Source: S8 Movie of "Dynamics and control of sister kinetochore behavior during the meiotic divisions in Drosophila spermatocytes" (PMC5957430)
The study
The authors film cultured Drosophila spermatocytes and track kinetochores (KTs) through both meiotic divisions, in normal cells and in cells with altered chromosome pairing or KT proteins.

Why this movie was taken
In tef mutants, conjunction of autosomal homologs is defective, giving unpaired chromosomes (univalents) in meiosis I, while X and Y still pair and serve as an internal reference. A tef mutant spermatocyte expresses Cid-EGFP (centromeres, shown white/grey) and His2Av-mRFP (chromatin, shown magenta). Maximum projections of 25 planes, 500 nm apart, every 10 s; the printed clock (h:mm:ss) runs from 0:00:00 to 0:20:07. Scale bar 3 µm. Single panel; the same sequence plays three times. First pass: only XY KTs marked (X bright red, Y light red) with comet tails showing recent paths. Next two passes: paired spots also mark the two sister KTs of three univalents from the metaphase-like period on (green and yellow: the two chromosome 4 univalents; blue: a large autosome). The last pass omits chromatin.

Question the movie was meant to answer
How do the sister KTs of univalents behave during meiosis I, relative to the behaviour of the XY pair?

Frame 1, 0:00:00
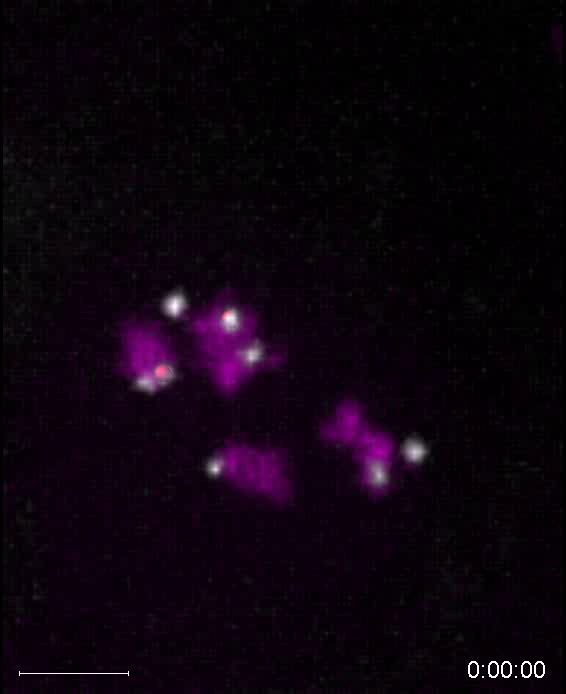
The system is a Drosophila spermatocyte entering meiosis I, where homologs must separate while sister chromatids stay together. Male flies do this without crossovers: conjunction proteins hold the homologs together, and each chromosome's two sister kinetochores normally act as one unit facing one pole. When the partners are pulled to opposite poles, the resulting tension stabilises their microtubule attachments. In this tef mutant the autosomes lose conjunction, so six univalents should accompany an intact XY bivalent. The experiment asks how sister kinetochores behave when their chromosome has no partner to pull against, with XY as a control in the same cell.

The cell now appears to be near the start of prometaphase I. His2Av-mRFP shows condensed chromatin in separate masses with no metaphase plate; the spindle is unlabelled, so attachment cannot be judged directly. Cid-EGFP marks about eight centromere spots, as expected for X, Y and six autosomal univalents if each spot is an unresolved sister pair. The marked X and Y centromeres lie roughly 2 µm apart, on neighbouring chromatin masses. Two bright centromeres with almost no visible chromatin, on opposite sides of the group, are probably the tiny fourth chromosomes, already apart as failed conjunction predicts.

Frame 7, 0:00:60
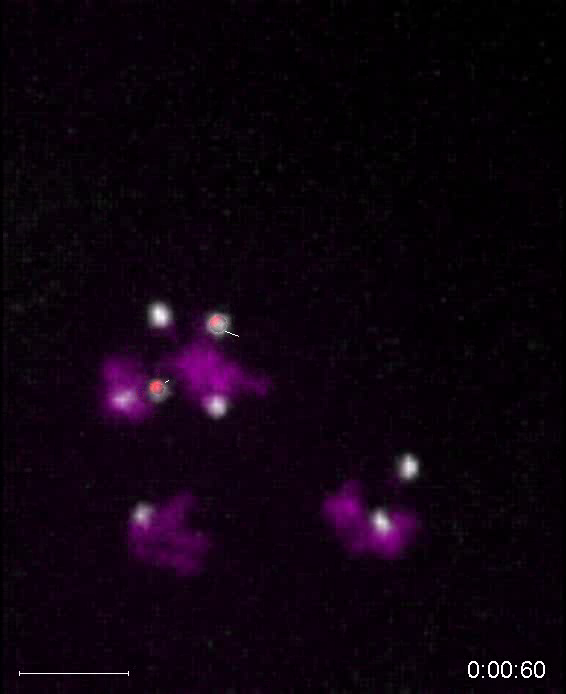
The chromosomes are in active prometaphase I: individual kinetochores appear to be capturing microtubules and moving in abrupt, unsynchronised bursts rather than settling at a plate. The lower large univalent's Cid-EGFP spot moves away from the main group by about 2 µm in one 10 s step, then nearly stalls, with its chromatin splayed behind it. Another centromere seems to cross the edge of the chromatin mass next to the sex chromosomes just as fast, leaving a drawn-out chromatin arm on the side it came from. Such speed is probably motor-driven gliding along spindle microtubules, often attributed to kinetochore dynein, rather than slower microtubule shortening.

The probable fourth chromosome at the far side moves about a micron and back, as expected if its attachments are not stable. The X and Y centromeres shift only slightly and remain about 2.4 µm apart, so there is no sign yet of added stretch across the bivalent. Sister kinetochores are not clearly resolved on any chromosome.

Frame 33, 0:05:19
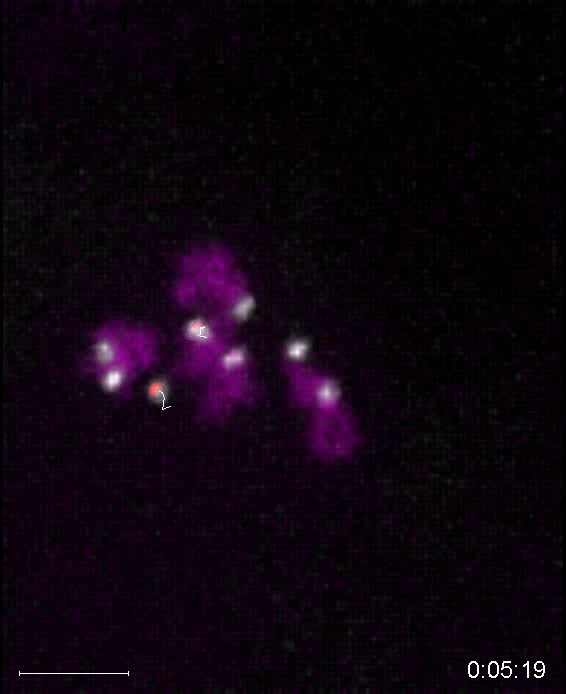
The spindle is gathering its scattered chromosomes, and the univalents reach the group by wandering rather than by one direct pull. The outer large univalent first travels farther away, until about 2:30. It then turns back, covering about 4 µm between 3:49 and 4:39 with its centromere generally at the edge of its chromatin, as expected if the kinetochore is being pulled. The other outlying large univalent also joins. One probable fourth chromosome sweeps more than 6 µm across the outlying side of the group between 2:10 and 2:59, over the large univalent there, then returns, suggesting that it repeatedly loses and remakes attachments. Without a homolog to resist the pull, tension probably cannot stabilise a univalent held from one pole.

The X and Y centromeres instead stay about 2–2.6 µm apart while their axis turns only about 20°. That restraint fits an intact bivalent, perhaps already bioriented, although it shows no added stretch. By 5:19 several autosomal Cid-EGFP spots look elongated, possibly because sister kinetochores are starting to separate, but motion or overlap could also explain this. No tidy plate has formed.

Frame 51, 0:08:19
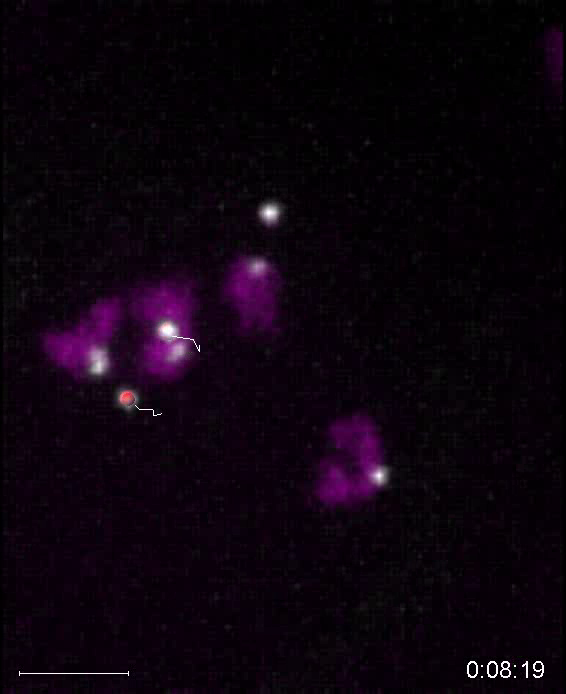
The univalents scatter again, so the gathering at 5:19 was not stable congression. After about 5:49, one probable fourth chromosome travels almost steadily away from the group, nearly 4 µm in 2.5 min, while a large univalent leaves the sex chromosomes' side in a similar direction, its centromere leading and its chromatin trailing. Their sister kinetochores are probably pulled together toward the same pole. The outer large univalent departs oppositely, about 2.7 µm, and its centromere shifts from edge to edge of its chromatin, suggesting changing attachments. The other probable fourth chromosome swings out, returns, and by 8:19 seems to overlap a large univalent's centromere.

X and Y stay about 2.1 µm apart on much the same axis, even when both shift together, which strengthens the case for a bioriented bivalent. Most autosomal spots are now compact, weakening the earlier hint of sister separation; the one doublet is probably two chromosomes.

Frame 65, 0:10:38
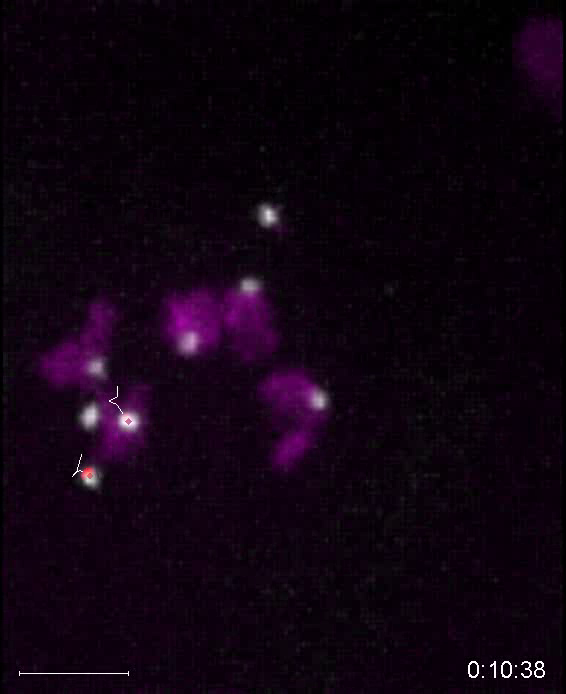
The intact XY bivalent is moving as one unit. X and Y shift about 2.5 µm nearly along their own axis, X leading, over 2.3 min while staying roughly 2 µm apart. Probably one kinetochore's microtubules shorten as its partner's lengthen, as a bioriented pair would allow, though no sustained stretch appears. Nearby univalents do not follow, so drift cannot explain the whole movement. XY chromatin now separates from the large univalent it overlapped and lies largely between the X and Y centromeres.

The autosomes behave independently. The fourth chromosome that overlapped a large univalent's centromere parts from it, travels about 2.7 µm to beside X, then returns nearly 2 µm within 20 s. The other stays almost parked. The outer large univalent comes back about 2.7 µm, yet its centromere mostly faces away from the group, so a push on the chromatin arms may contribute. Two neighbouring large univalents hold their centromeres on opposite sides, perhaps facing opposite poles. Sister kinetochores remain unresolved.

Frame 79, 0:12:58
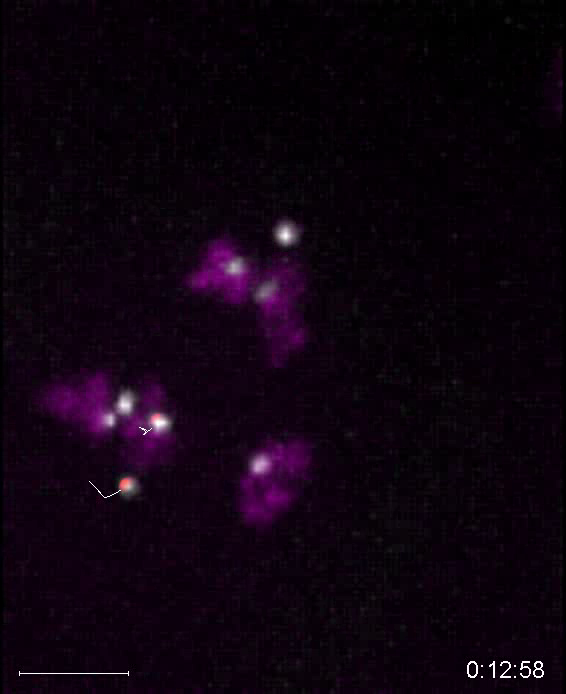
Univalents are still changing how they attach, while XY holds its geometry. The clearest reorientation is in the outer large univalent. Its centromere faces outward until about 11:28, covers some 2 µm to another chromatin end within 20 s, and by 12:08 protrudes on the inner side with its chromatin bent behind. The whole chromosome then moves off. Its kinetochore probably released one set of microtubules and was pulled by another; rotation alone would not explain the protrusion.

The fourth chromosome near XY waits beside X, then travels about 2 µm after 12:08 to a large univalent's centromere. The other stays nearly parked, perhaps near a pole. The two neighbouring large univalents now bring their centromeres to about 1 µm apart, on the side toward it, weakening my guess that they faced opposite poles.

X and Y remain roughly 2 µm apart, shifting sideways by about 1 µm, perhaps partly by drift. One autosomal spot looks elongated, but clear sister separation is still absent.

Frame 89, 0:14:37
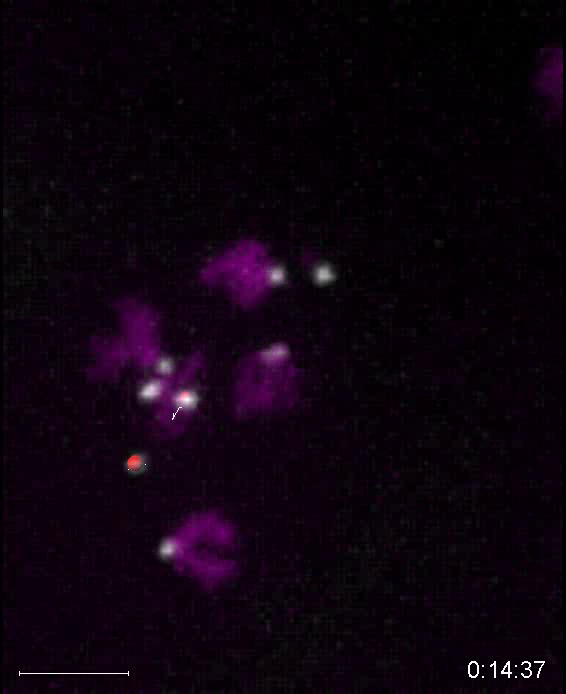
Univalents are still moving under pulls from one side at a time, with no plate forming. The outer large univalent confirms its switch of attachment: its centromere leads it some 3.5 µm past the XY side in two bursts separated by a near pause around 13:28–13:48, its arms trailing in an open V by 14:37. Both its sister kinetochores are probably pulled toward the same pole.

One of the two neighbouring large univalents instead retreats about 1.7 µm at a steadier pace, centromere trailing, so microtubule growth or a push on its arms may drive it. The pair's centromeres part to about 2 µm, meaning their proximity at 12:58 was not a lasting association. The retreating centromere stays bar-shaped from 14:07 on, a better hint of sisters coming apart, though still unresolved.

The fourth chromosome near XY seems to slip past the adjacent large univalent's centromere, although their overlap makes identities uncertain. X and Y shift less than a micron and stay only about 1.8–2 µm apart, still behaving as a restrained bivalent but showing no rise in tension.

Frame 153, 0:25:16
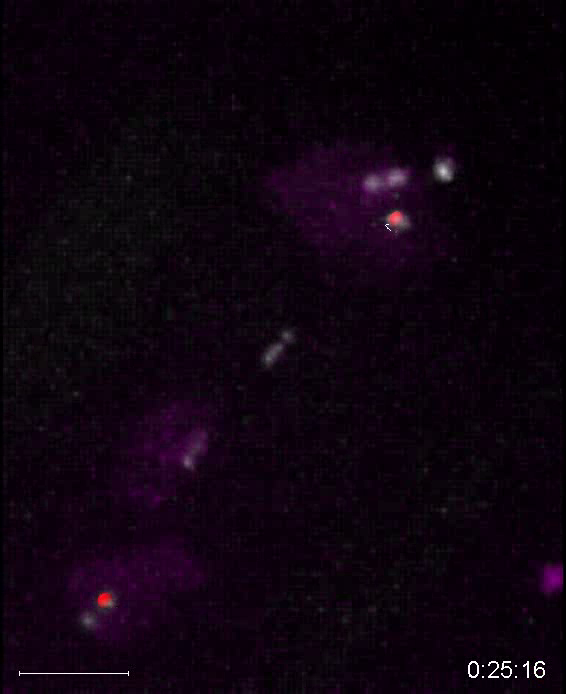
The cell enters anaphase I between 18:07 and 19:56. X and Y, still only about 2.8 µm apart at 18:07, jump to about 7 µm, then part more slowly to about 13 µm. Spindle elongation probably supplies much of the later movement, since the univalents already near opposite poles also draw apart, from about 11.7 to 15.5 µm between 19:56 and 24:56. Release of this linked pair supports its earlier biorientation.

The univalents segregate without partners. Before onset, the two neighbouring large ones gather beside the parked fourth chromosome, supporting my guess that it sat near a pole. These three end with Y, while the outer large univalent ends with X, so each probably had both sister kinetochores attached to one pole.

The other fourth chromosome and a large autosome lag between the poles. Their Cid-EGFP signals stretch to nearly 1 µm along the spindle axis, the clearest sign yet of sister kinetochores pulled oppositely. They do not disjoin, probably because protected centromeric cohesion still links the sisters. Polar chromatin becomes diffuse, consistent with decondensation, although bleaching may contribute to its dimming.

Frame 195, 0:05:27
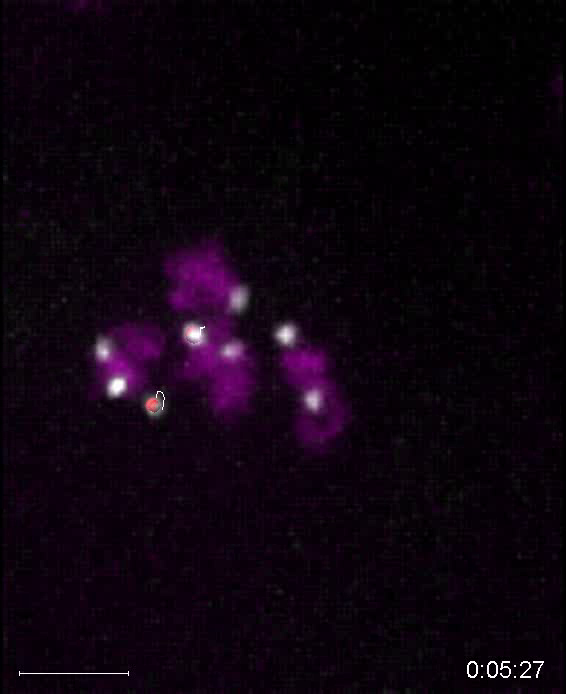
The late-anaphase spindle keeps elongating and the two laggards end up on opposite sides. X and Y part from about 13 to 16 µm by 31:04. The lagging fourth chromosome moves along with the Y group and gains on it only slightly, remaining about 4 µm short of Y, while the lagging large univalent drifts toward X's chromatin. Their Cid-EGFP signals, about 1 µm long at 25:16, shorten to compact spots by 29:55. The sisters were therefore probably stretched by opposing pulls, which relaxed as one attachment was lost or weakened. Neither pair splits, supporting intact centromeric cohesion. The likely result is unequal: four autosomal univalents on Y's side and two on X's. Chromatin remains diffuse at both ends.

The recording then replays, so the scene at 5:27 is this same cell back in prometaphase I, not a second division. Its eight centromeres are mostly compact, with sisters unresolved, and X and Y lie about 2.2 µm apart, within the narrow range they kept until anaphase.

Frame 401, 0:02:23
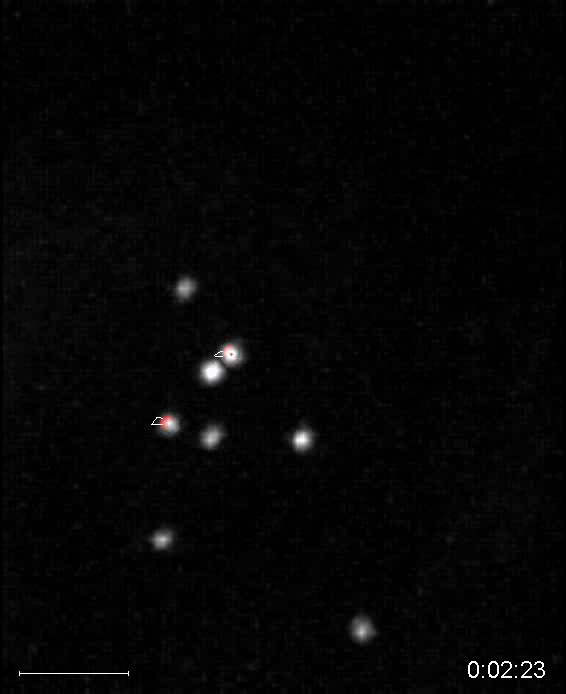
Replayed with sister kinetochores marked from about 14:00, this same meiosis shows how the univalents' sisters respond at anaphase. Through late prometaphase the marked sisters of all three univalents stay only about 0.2 µm apart, so none shows sustained tension between sisters. As X and Y begin to part near 18:40, the sisters of the lagging fourth chromosome and large autosome also spread. They peak near 0.75 and 0.5 µm around 25:00, then fall back to about 0.3 µm by 29:30. The polar fourth chromosome's sisters stay about 0.2 µm apart throughout. The laggards' sisters are probably pulled toward opposite poles against centromeric cohesion, whereas the polar pair probably faces one pole.

At 2:23 in the next replay, the cell is back in early prometaphase I. Its eight Cid-EGFP centromeres span about 10.5 µm, against roughly 6 µm at 5:27, so the unpaired autosomes are gathered in between. The outer large univalent sits more than 5 µm from the nearest other centromere. X and Y lie about 2.6 µm apart, supporting physical linkage, though spacing alone does not prove biorientation.

All eight spots are compact and single, as expected for eight chromosomes with closely joined sisters. The bright centromere 0.7 µm from Y is one of the wandering fourth chromosomes and not a separated Y sister. Chromatin is omitted in this pass, so arm positions cannot be judged.

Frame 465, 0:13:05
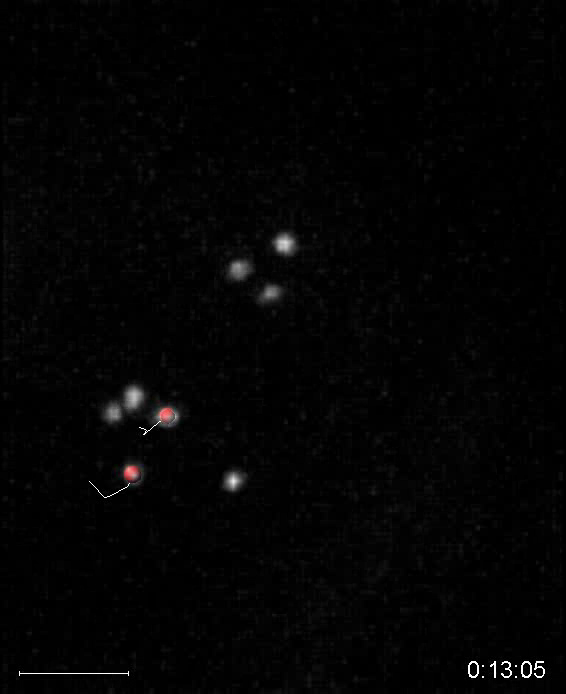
The univalents sort themselves unevenly across the spindle while the XY bivalent stays restrained, as in the earlier playback of this same meiosis. After gathering by about 4:13, they disperse. One probable fourth chromosome moves about 3.5 µm outward between 5:53 and 9:34, then stays within about a micron. Two large univalents reach it in turn, the second closing more than 2 µm after 11:15, so three centromeres now sit within 1.5 µm of each other. They are probably pulled toward the same pole. The outer large univalent heads back toward XY, and the last two univalents crowd beside the sex chromosomes.

X and Y keep nearly the same axis, their spacing easing from 2.6 to 1.8 µm, so linkage persists without rising tension. Their parallel 2 µm shift between 7:44 and 9:34 is partly drift, since all centromeres move that way. With chromatin omitted, eight Cid-EGFP spots remain countable, so the doublets are neighbouring chromosomes. One autosomal spot looks slightly elongated, but no sisters have clearly separated.

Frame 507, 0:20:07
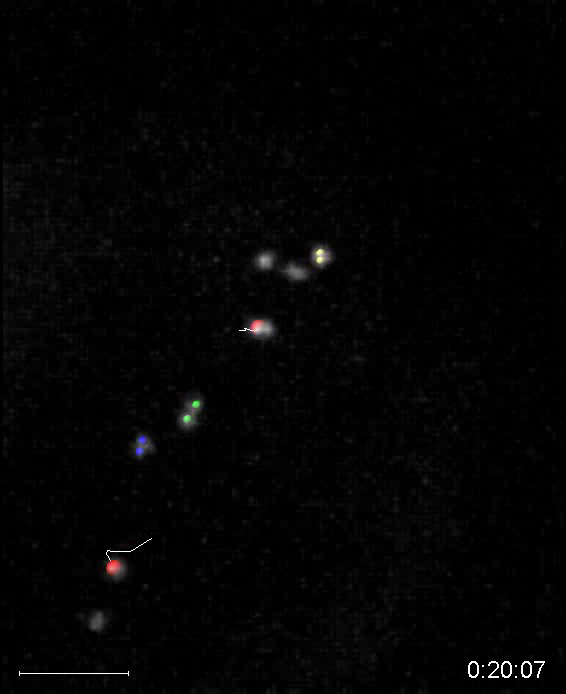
The cell passes from prometaphase-like sorting into anaphase I, and the univalents' positions match their sister spacing. X and Y widen unsteadily, from about 1.8 µm at 15:26 to 2.2–2.6 µm between 16:06 and 17:27 and 2.8 µm by 18:07, perhaps reflecting late tension, then part to 4.3 µm at 18:57 and 7.7 µm at 20:07. The polar univalents on opposite sides are already about 11 µm apart by 16:57, up from 8 µm at 15:26, and reach only 11.7 µm by 20:07. X and Y therefore move poleward with little spindle elongation yet.

The parked fourth chromosome keeps its marked sisters within about 0.2 µm, as expected if both face one pole. The outer large univalent retreats far beyond X by 16:36 and stays there as X approaches. The other fourth chromosome and the marked large autosome remain between the poles. Their sisters are also about 0.2 µm apart until 18:07, then widen as X and Y part, to about 0.45 and 0.3 µm by 20:07, roughly along the spindle axis. They are probably pulled oppositely yet held by centromeric cohesion. These small spacings approach the optical limit, but the widening is seen only in the two univalents left between the poles.

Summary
In male *Drosophila* meiosis I, conjunction links homologs so that opposing pulls can stabilise their attachments. In this tef spermatocyte, six autosomal univalents accompany a linked XY pair. From 0:00 through prometaphase I, the univalents wander, some moving about 2 µm in 10 s. They gather near 5:19, scatter by 8:19 and never form a tidy plate. The outer large univalent swings its centromere around at 11:28–12:08, then travels past XY by 14:37, probably having exchanged attachments. X and Y stay about 1.7–2.8 µm apart until 18:07.

Anaphase I begins near 18:00–19:00. X and Y part to 7.7 µm by 20:07, while univalents already near the poles barely separate further. Spindle elongation then helps carry X and Y to about 16 µm by 31:04. A fourth chromosome and a large autosome lag with stretched sister centromeres, then drift to opposite sides, toward Y and X respectively, without visibly disjoining. The replays show this same division again.

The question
The movie answers this partly. Univalent sister kinetochores behave in two ways. Before anaphase, the marked sisters of all three univalents are only about 0.2 µm apart. The polar fourth chromosome's stay at 0.2 µm throughout, suggesting both face one pole. Those of the other fourth chromosome and marked large autosome, lying between the poles, start to spread as X and Y part near 18:40. They reach about 0.45 and 0.3 µm at 20:07 and about 0.75 and 0.5 µm near 25:00, suggesting bipolar attachment that cohesion resists. They lag, whereas X and Y separate promptly, matching the biorientation suggested by their restrained geometry at 8:19 and 14:37. The smaller spacings approach the optical limit, microtubules are unlabelled, early sisters are unresolved, and this is one cell.

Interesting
1. Anaphase begins although univalents apparently pulled to one pole coexist with bipolar ones. The spindle checkpoint may delay but not block it: in uno mutants, where all chromosomes are univalents, meiosis I lasts about 17 min longer than in controls before the cell exits [PMC7529252]. The coexistence is fairly sure, the mechanism speculative. Image Mad1 or Mad2 with labelled microtubules, and compare timing with wild type and checkpoint mutants.

2. The laggards' sisters spread mainly after anaphase onset, their centromeres nearly 1 µm long at 25:16, then become compact by 29:55 without splitting. One attachment may fail, or late-anaphase force may fall, while protected cohesion holds the sisters. The shortening is fairly sure; rotation or depth could contribute. Cut one side's microtubules with a laser, or remove MEI-S332, without which centromere cohesion is lost from anaphase I [PMC4199692], and ask whether sisters disjoin.

3. Four univalents appear to end on Y's side and two on X's, three of the four having gathered at the same pole before anaphase. With the sex chromosomes this is 5:3, compatible with the random segregation known for univalents when conjunction fails [PMC7529219]; one cell cannot exclude pole bias. Score many cells with chromosome-specific centromere labels, and compare the two poles' microtubule density and centrosome size.

